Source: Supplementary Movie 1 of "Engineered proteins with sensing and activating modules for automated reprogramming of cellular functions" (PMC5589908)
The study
The authors build single proteins (iSNAPs) meant both to sense tyrosine phosphorylation and to switch on an enzyme, and test them in vitro, in fibroblasts and in macrophages.

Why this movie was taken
It is part of the first live-cell test of Shp2-iSNAP, which joins a phosphorylatable peptide from SIRPα, the FRET pair ECFP (donor) and YPet (acceptor), and the phosphatase Shp2 without its C-terminal tail. It is designed so that phosphorylation of the peptide lets it bind Shp2's N-SH2 domain, changing FRET. One transfected mouse embryonic fibroblast (MEF) is shown in a single panel, before and after platelet-derived growth factor (PDGF, 10 ng/ml); the label "PDGF" marks the treatment. Cells were kept in 0.5% serum on fibronectin and imaged on an inverted fluorescence microscope. Colour gives the FRET/ECFP ratio (cold low, hot high; the colour key is stated for the paper's other movies); brightness gives ECFP intensity. Frame interval and scale are not given.

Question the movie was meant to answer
Does the FRET/ECFP ratio of Shp2-iSNAP change in a living fibroblast after PDGF, and if so when and where in the cell?

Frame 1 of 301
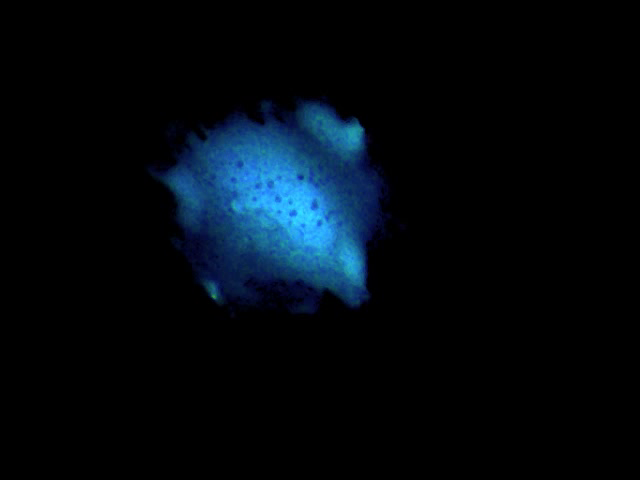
The system is a mouse embryonic fibroblast carrying Shp2-iSNAP, a protein that turns a tyrosine-kinase signal into a change of shape. In fibroblasts generally, PDGF makes its receptors dimerise and phosphorylate one another, activating Src-family and other kinases. Those kinases should phosphorylate the SIRPα peptide, which can then dock on the N-SH2 domain and shift the geometry of ECFP and YPet. In native Shp2, N-SH2 plugs the catalytic site, so docking should also free the phosphatase (PMC8007070); the ratio reports only the conformation, not enzyme activity. Cellular phosphatases can reverse the phosphorylation.

No PDGF label is present, so this is the baseline. The fibroblast is spread on fibronectin, and its sensor reads a low FRET/ECFP ratio almost everywhere, as expected if low serum keeps kinase activity modest and most peptide unphosphorylated. ECFP is brightest in an elongated central region that is probably the nucleus, so the sensor appears to reach nucleus and cytoplasm alike and reads the same low ratio in both. Most of the round spots that exclude it lie inside this region and are probably nucleoli or dense chromatin. The ratio is slightly higher in some marginal lobes and one small peripheral tip, perhaps from basal phosphorylation at adhesions or ruffles, though small structures give noisy ratios.

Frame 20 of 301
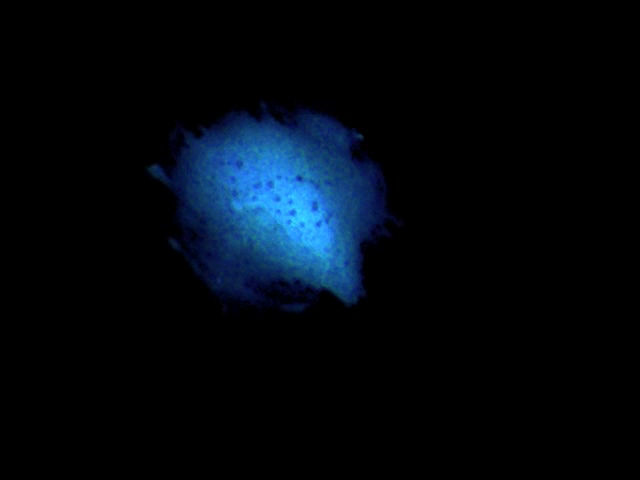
The fibroblast is still unstimulated, with no PDGF label, but its edge is remodelling by itself. The lobe at the cell's pointed lower corner subsides first, then the larger lobe on the upper margin and the side lobe flatten, and the edge pulls back into a notch beside one remaining tip. These were probably ruffles, thick folds of actin-rich cytoplasm, collapsing as basal actin turnover continued; their ECFP fades while the cell's spread outline shrinks only by about 4%.

The sensor's slightly raised ratio disappears with the lobes, and the small bright tip at the lower side vanishes with them. The lobes were brighter than their surroundings, so noise explains their ratio poorly. Local basal phosphorylation that phosphatases then reversed is possible; so is an artefact from ruffles moving between donor and acceptor exposures.

The cell body stays at low ratio, and the spots that exclude sensor hardly move. This gives a quieter, more uniform baseline for PDGF.

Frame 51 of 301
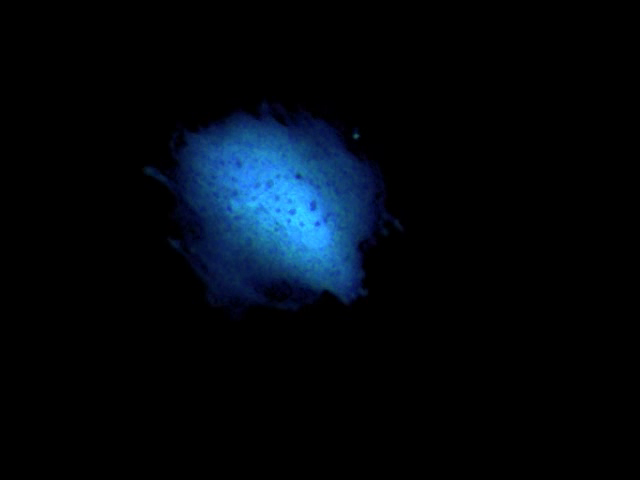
The fibroblast is still unstimulated, with no PDGF label, and it is now withdrawing part of its margin. The lobe beside the notch pulls back first, leaving its small tip outside the cell as an isolated spot; the edge then straightens more slowly and the notch disappears. Probably actomyosin contraction drew the lamella inward while an adhesion held the tip to fibronectin, leaving a fragment or a retraction fibre too thin to see. Fine processes on the neighbouring flank persist, as if still anchored, and the opposite lower margin spreads slightly, so the cell is not simply shrinking.

The cell body's FRET/ECFP ratio stays low, so this basal remodelling occurs without a detectable cell-wide sensor response. The stranded spot reads a somewhat higher ratio than the neighbouring margin. Adhesion-associated kinase activity could explain it, but so could the noisy ratio of a tiny, dim structure.

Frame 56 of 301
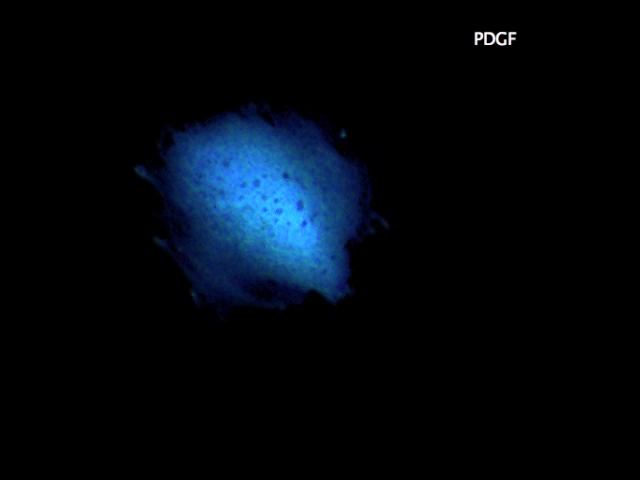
PDGF has now been added, but the fibroblast's sensor has not yet visibly answered: the FRET/ECFP ratio stays at its baseline through the nucleus, cytoplasm and margins, with no new ruffles. Receptor binding and autophosphorylation are usually fast in fibroblasts. This is the first image under the label, so it may simply have been taken before PDGF mixed in, or before kinases had phosphorylated enough SIRPα peptide, against phosphatases, to shift the average sensor conformation. One image cannot define a delay, and no frame interval is given.

The cell has not migrated. Its body, anchored side processes, internal spots and even the stranded spot all shift together by the same amount, about 6% of the cell's width, so the dish or field moved, probably during the addition. That the spot keeps its place relative to the cell fits material still stuck to fibronectin, and its ratio remains slightly raised.

The handling itself thus causes no obvious cell-wide ratio jump, making a later rise easier to attribute to PDGF signalling.

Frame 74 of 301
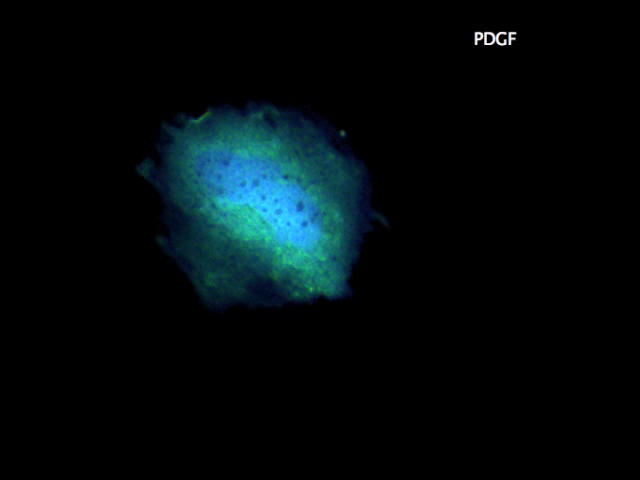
The fibroblast now answers PDGF: its cytoplasmic sensor shifts toward the high-FRET state. The rise is faint in the first new image of this interval, by about frame 62, and strengthens steadily in the next two. It starts almost together in cytoplasm next to the nucleus and far out in the lamella, with the lower margin slightly ahead. Probably receptor-activated kinases, likely including Src family, are outpacing phosphatases, so more SIRPα peptide docks on N-SH2. The ratio still does not show that the phosphatase is active.

The nucleus barely changes, so its border with the cytoplasm becomes increasingly sharp. Nuclear sensor may see little kinase activity and exchange slowly with the cytoplasm.

The cell also spreads: its margin advances and the footprint grows by about 6% by frame 68, while the lower notch begins to fill. A thin high-ratio ridge, probably a new ruffle, appears on the upper margin only after the cytoplasmic rise, though motion between exposures could exaggerate its ratio. The stranded spot's ratio rises too, suggesting it kept responsive membrane or a thin connection.

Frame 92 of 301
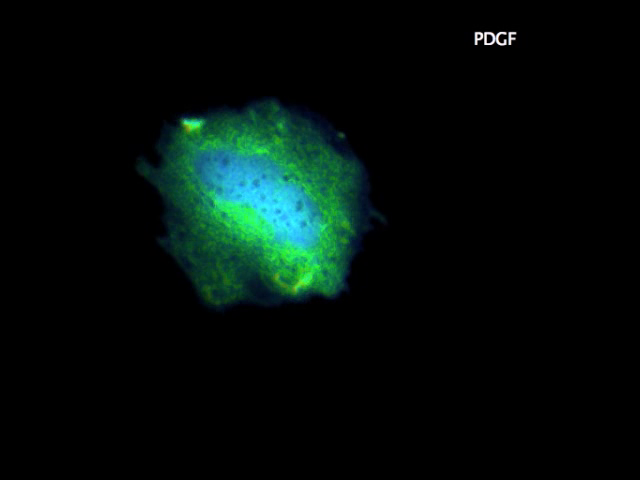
The fibroblast's PDGF response deepens through its whole cytoplasm. The sensor's ratio climbs steadily and by nearly the same amount beside the nucleus and out in the lamella; the cytoplasm next to the nucleus looks strongest mainly because more sensor lies there. So even a rise suggests soluble kinases acting well beyond the receptors, or phosphorylated sensor mixing by diffusion faster than it is made. In MEFs, an untethered sensor for PDGF receptor itself did not respond significantly to PDGF (PMC5431615), which favours kinases downstream of the receptor here. The nucleus lags, turning only slightly upward, which could be slow exchange or out-of-focus cytoplasm above and below it. Its persistent contrast argues against a whole-field optical drift. The thin outermost rim on the right flank also remains low and dim.

Actin remodelling accelerates alongside. The upper ridge thickens into a compact fold, and a curved ruffle builds inside the lower margin, the latter resembling the circular dorsal ruffles PDGF induces in other fibroblasts, probably through PI3K and Rac. The upper fold has low- and high-ratio sides, as expected if it moved between exposures, so its extreme values are poor evidence of local phosphorylation.

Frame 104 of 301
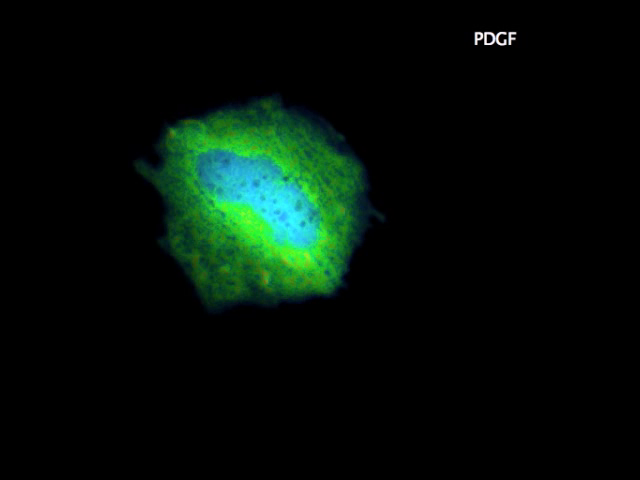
The fibroblast's PDGF response keeps strengthening in the cytoplasm while its first ruffles resolve, so the sensor's high-FRET state outlasts them and does not depend on these folds. The ratio rises by similar steps from image to image and almost equally next to the nucleus, across the lamella and at the previously weaker flank, meaning phosphorylation still outpaces dephosphorylation everywhere in the cytoplasm. The cup of cytoplasm beside the nucleus is brightest in ECFP, probably because it is thick, but its ratio is hardly higher than elsewhere. The nucleus remains low behind a sharper border, supporting limited kinase access and slow exchange.

The curved ruffle near the lower margin closes into a compact patch and disperses; the upper fold tilts, then collapses, leaving a thin curved rim. Circular ruffles in other fibroblasts close similarly, often with macropinocytosis, but no resulting vesicle is clear here. The dim lower notch fills with cytoplasm, and the stranded spot fades as the neighbouring margin reaches it, probably by actin-driven spreading.

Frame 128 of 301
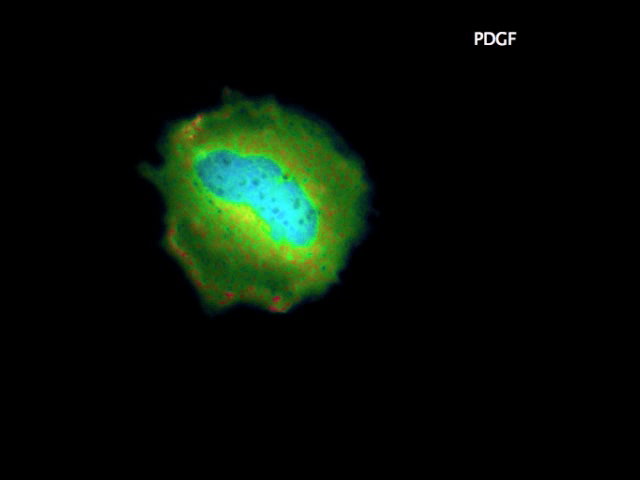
The fibroblast is still moving more of its sensor into the high-FRET state, so kinases have not yet been balanced by phosphatases. The ratio climbs in parallel beside the nucleus, across the lamella and toward the rim, passing about half of its final colour shift near frame 110; nothing suggests a wave travelling out from the nucleus. The nucleus climbs too, but far less and almost evenly, as expected if phosphorylated sensor enters slowly, though overlying cytoplasm could contribute.

A second wave of actin remodelling follows at the margin. A lobe extends at the upper corner, acquires a high-ratio edge, and that fold ends up lying further inward, like a ruffle folding back. Patches along the lower edge multiply, and the lower flank gains a nearly continuous ridge with a dimmer, probably thinner, lamella behind it. The ridges could hold sensor phosphorylated near active receptors or adhesions, but motion between exposures could inflate their ratios. The broad rise in the quieter cytoplasm is firmer evidence.

The fine process on the right flank fades and shortens, probably losing its anchorage, while the opposite process persists.

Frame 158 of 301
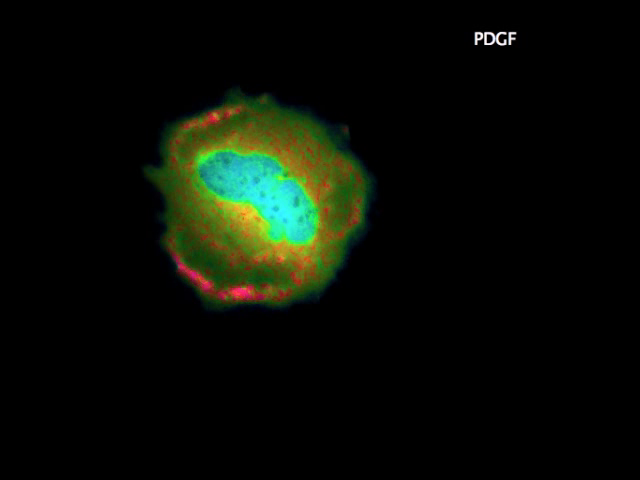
The fibroblast keeps converting cytoplasmic sensor to its high-FRET state while its margin ruffles more vigorously. The cup beside the nucleus and the surrounding lamella climb gradually, so kinases still outpace phosphatases. The nucleus rises only slightly; a small lobe at its lower end reaches an intermediate ratio, perhaps where cytoplasm overlaps it.

Actin remodelling is faster than this broad rise. Along the lower margin, patches merge into a ridge, which bows inward, partly encircles a dim, probably thin patch of lamella, then gives way to a marginal ridge again. It therefore does not close like the earlier curved ruffle. The upper fold thickens and draws out into a beaded band, and smaller ruffles begin on the right flank.

The ridges now stay at high ratio through successive shapes, mostly without an opposing low-ratio side. Motion between exposures explains that less well than I suggested; phosphorylation concentrated near ruffling membrane is more plausible, though still unproven.

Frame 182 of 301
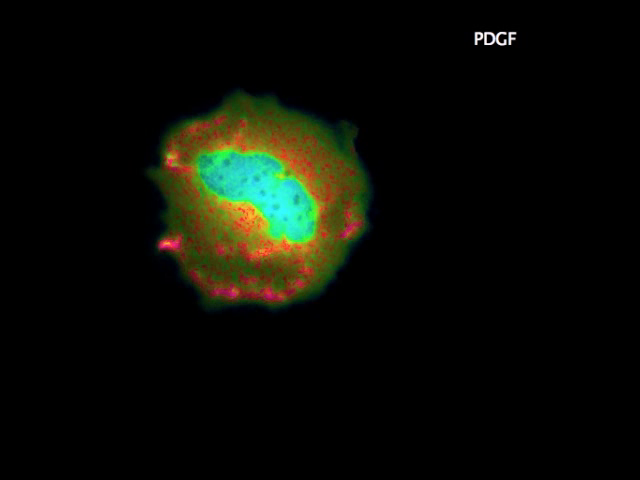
The fibroblast is still pushing its cytoplasmic sensor toward the high-FRET state, so kinases keep a lead over phosphatases. The gain is gradual and shared by the cytoplasm beside the nucleus and the lamella away from it. The nucleus warms only marginally, so its separation from the cytoplasm persists.

The ruffles reorganise much faster, breaking from long ridges into compact folds. At the lower left flank, the ridge thickens inward, crumples, then becomes a knob projecting beyond the margin. The upper band travels around the corner toward the anchored process and condenses, while the right-flank arc gathers at its lower end. Probably Rac-driven actin assembly moves laterally along the edge as older sections disassemble. The dim lamella behind the lower and right ridges partly refills with cytoplasm, and lobes widen along the upper margin.

The knob's uniformly high ratio again fits local phosphorylation, but the upper fold's mixed ratio keeps motion between exposures a plausible contributor.

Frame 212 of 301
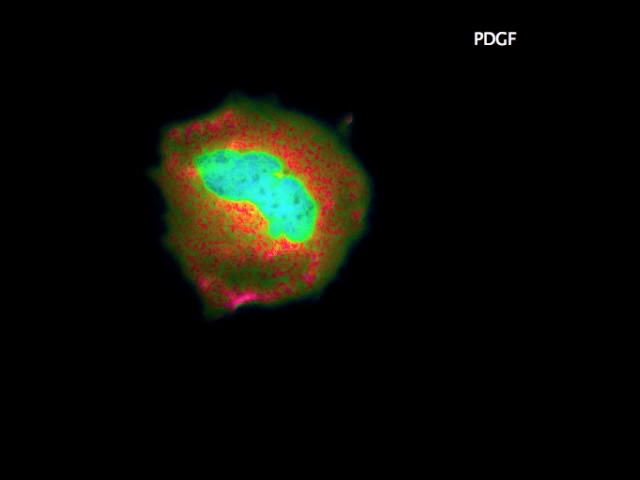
The fibroblast's cytoplasmic sensor makes its last clear gains toward the high-FRET state, then stops climbing: the ratio rises slowly to about frame 206 and is unchanged at 212. The high ratio now joins into a broad zone around the nucleus and through the upper lamella, including places without folds, while the nucleus warms only slightly, mostly at its upper end. Phosphorylation and dephosphorylation may be coming into balance, or most of the available sensor may already be phosphorylated.

The ruffles turn over much faster. The lower-left knob draws back against the cell, spreads along the flank as a beaded band and disperses, while the margin advances to fill the notch beneath it. The fold thus probably relaxes into spreading lamella as its actin is recycled. The upper fold and right-flank arc also break up. The lower ridge fragments, then a short, intense ridge reforms at an inward-curving edge; its extreme ratio may include motion between exposures. The thin lamella behind it partly refills, then dims again.

At the upper right, a faint lobe narrows to a stalk with a raised-ratio tip, probably a retraction fibre still anchored to fibronectin.

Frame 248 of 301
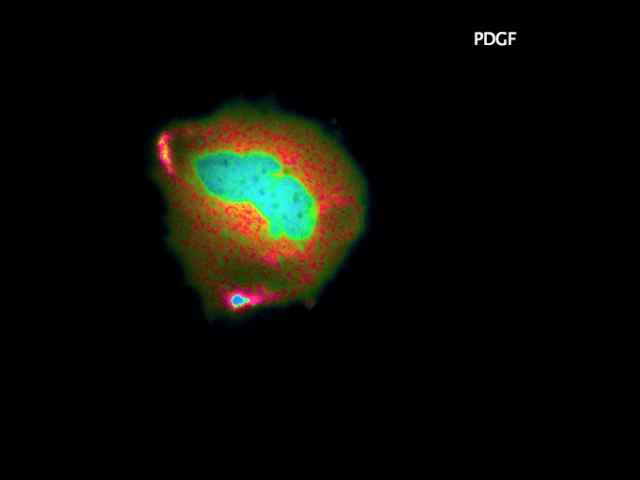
The fibroblast's PDGF response is levelling off: its cytoplasmic sensor stays in the high-FRET state with little further gain, suggesting phosphatases now nearly balance kinases. The nucleus remains low, and the slight warming at its upper end has faded, so that was probably overlying cytoplasm rather than sensor entering.

Actin remodelling has not settled. The lower ridge sweeps inward, opens into a cup around thin lamella, then folds into a V and collapses quickly to a compact knot that persists. The knot's core reads low inside a high-ratio rim. Dephosphorylation there is possible, but the core is also where sensor is densest, so a saturated FRET signal is likelier. At the upper left corner, a second ruffle arches around thinning lamella, condenses, and lengthens down the margin, so protrusive activity is concentrating at two sites.

The upper-right stalk fades, leaving a dim spot nearer the cell, as if the retraction fibre lost its anchorage.

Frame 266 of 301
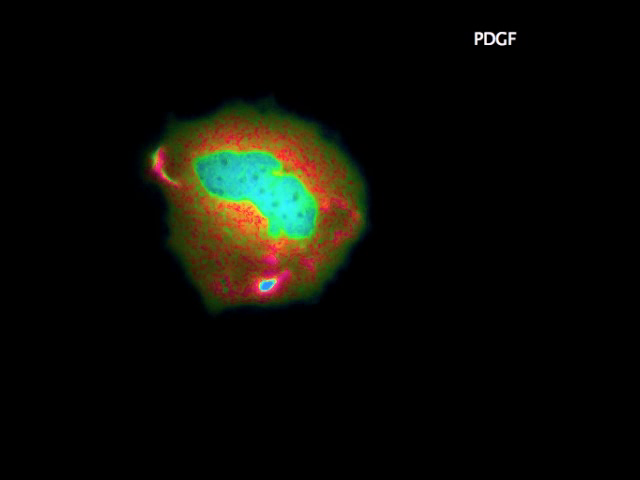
The fibroblast's biosensor is now near a plateau, while its actin keeps turning over. The cytoplasm holds its high FRET/ECFP ratio with no clear further gain, and the nucleus stays low, so kinases and phosphatases still appear close to balanced.

The lower knot first swells at the margin, then slides inward and sideways, leaving lamella between it and the edge as the thin area behind it partly refills. In other fibroblasts, ruffles move inward like this when actin assembly at the edge and myosin pull carry them rearward. Its low-reading core travels with it inside the high-ratio rim, which motion between exposures would not readily produce; saturated FRET signal still seems likelier than dephosphorylation.

The upper-left ruffle slips down the flank and bends into a hook around thin lamella, probably as new actin assembles at its lower end. Its low-ratio edges may come from motion. A weaker right-flank arc forms, then loosens into patches.

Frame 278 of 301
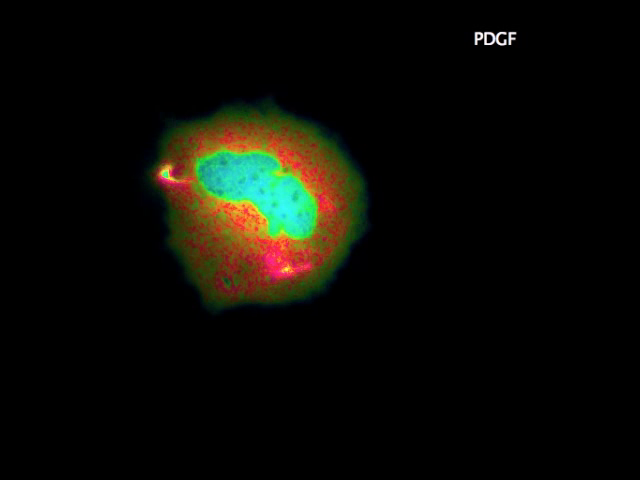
The fibroblast loosens its most compact ruffle as it carries it toward the nucleus, while the sensor's response holds near its plateau. The lower knot slides further inward, then opens quickly into a broad high-ratio patch with a short streak that still lies ahead of the knot's last position. Its actin may be disassembling, or the fold may only be unfolding as it is swept along; the frames do not separate these. Its low-reading core disappears as the sensor disperses, leaving high-ratio cytoplasm. That strengthens saturated FRET signal over local dephosphorylation, although rapid rephosphorylation is not excluded.

The upper-left ruffle does the reverse: its hook straightens into a band along the margin, then gathers into a compact fold with a tail reaching toward the nucleus. A small low-ratio core appears as it condenses, which again fits dense sensor, though motion between exposures could contribute.

The right-flank patches fade into more even lamella, and the footprint shrinks by about 2%. The surrounding cytoplasm stays high and the nucleus low, so the broad phosphorylation signal persists while individual folds come and go.

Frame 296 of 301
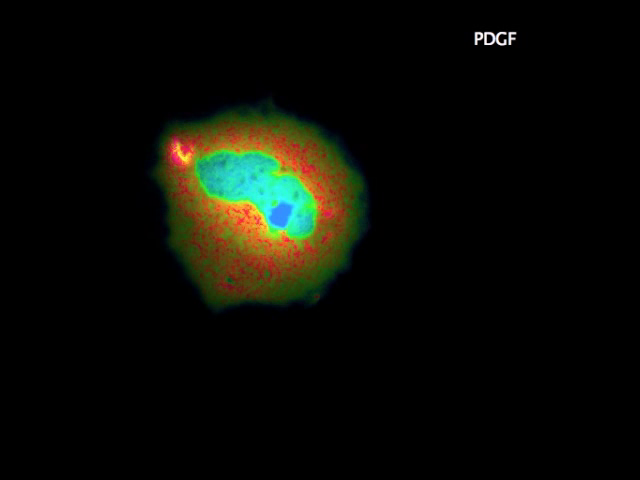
The fibroblast carries its lower ruffle onto the nucleus while the broad cytoplasmic response holds at its plateau. The loosened patch shifts up against the nuclear end and regathers into a ridge. A small, very low-ratio area then appears over that end and abruptly enlarges into a sharply bounded, featureless block. The fold was therefore probably swept rearward over the dorsal surface by actin flow, as ruffles move centripetally in other cells (PMC11507850).

Added phosphorylated cytoplasm should raise the ratio there. Instead the block takes the same fixed ratio as the earlier knot's core, at full brightness, so the drop fits signal saturated where fold and bright nucleus stack; sudden local dephosphorylation seems less likely. The rest of the nucleus is different: its dim and bright parts read the same low ratio, and cytoplasm of equal brightness reads far higher. Saturation thus does not explain the low nuclear ratio, which still points to little phosphorylated sensor inside.

The upper-left ruffle moves inward, loosens beside the nucleus as its low-ratio core vanishes, then refolds into a V, again consistent with dense sensor. The lower lamella evens out but stays high.

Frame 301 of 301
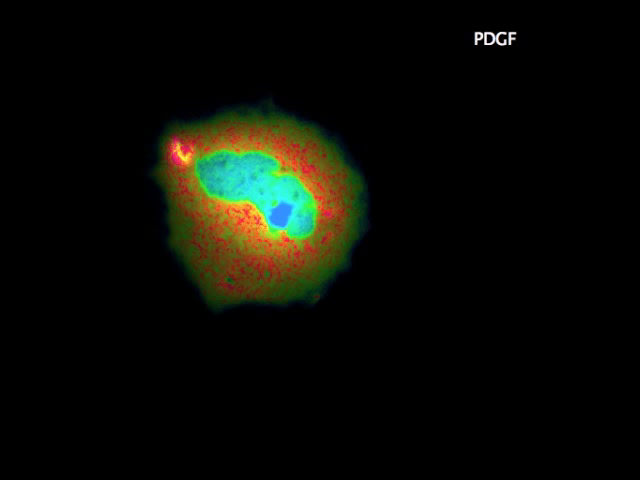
The fibroblast shows no change over this last interval. The V-shaped ruffle, the low-ratio block over the nuclear end and even the fine cytoplasmic grain are identical, so this is one image held to the end, not actin that has stopped turning over.

The movie therefore ends with cytoplasmic Shp2-iSNAP still in its high-FRET state, and no return toward baseline has been seen since PDGF. The sensor answered soon after the first PDGF image, rose almost together and by similar amounts throughout the cytoplasm, changed much less in the nucleus, and outlasted individual ruffles. This fits sustained phosphorylation of the SIRPα peptide and its docking on N-SH2, but one cell without a non-phosphorylatable control cannot prove that mechanism, or show that the phosphatase is active.

The plateau could mean balanced kinases and phosphatases or nearly complete phosphorylation of the available sensor. It is not simply the top of the display scale, because ruffles read higher still.

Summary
In this fibroblast, Shp2-iSNAP reports the contest between tyrosine kinases and phosphatases. By design, phosphorylation of its SIRPα peptide allows docking on N-SH2, which changes FRET between ECFP and YPet. Before PDGF (frames 1–55), the sensor reads low in nucleus and cytoplasm alike while the margin ruffles and partly retracts spontaneously. The first PDGF image (frame 56) is still at baseline; the next (frame 62) already shows a faint rise, which is clear by frame 74. The rise starts almost together throughout the cytoplasm, reaches about half its colour shift near frame 110, levels off near frame 206 and stays high to the end. The nucleus rises later and much less.

The cell spreads by about 6% as the response begins. Ruffles follow and turn over much faster than the ratio, probably through PDGF-driven actin assembly. By frames 236–296 they concentrate at two sites, the lower one moves inward until it appears to lie over the nucleus, and the footprint shrinks slightly. The broad high ratio outlasts individual ruffles.

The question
Yes: the FRET/ECFP ratio rises after PDGF. The movie answers this clearly for this cell's cytoplasm. Frames 1–56 show the low baseline, frame 62 the first faint rise, frames 68–206 its steady growth, and frames 206–301 a sustained plateau. Each image is held for about six movie frames and no interval is given, so neither the delay nor the rise can be put in minutes. As to where, the rise is nearly uniform in the cytoplasm, higher still in ruffles, lower at the thinnest rim and weak in the nucleus. Ruffle values may be distorted by motion, and the dense ruffle core and final block over the nucleus by saturation. One cell without a mutant or vehicle control cannot prove phosphorylation as the cause, and the ratio does not show phosphatase activity.

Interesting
1. The nucleus stays well below the cytoplasm from frame 68 onward. Saturation does not explain it: dim and bright parts of the nucleus read alike, and equally bright cytoplasm reads far higher. Kinase access may be limited and sensor exchange slow. The contrast is certain, the cause only moderately likely. Photobleaching recovery, FLIM and a nuclear-targeted sensor would test this.

2. The cytoplasm responds almost as one compartment, although PDGF receptors are activated at the surface. An untethered PDGF-receptor sensor did not respond significantly in MEFs (PMC5431615), so soluble kinases downstream of the receptor may act here, or phosphorylated sensor may simply diffuse faster than images were taken. I am unsure which. Faster imaging, Src-family inhibitors and a membrane-tethered sensor would help separate these.

3. Ruffles carry high ratios, and the lower one moves inward between frames 254 and 296. They may concentrate phosphorylated sensor as actin flow carries them rearward; I am fairly confident of the movement, less of the enrichment. Simultaneous donor–acceptor imaging, a phosphorylation-dead sensor, an actin marker, z-stacks and Rac or myosin inhibition would test both.

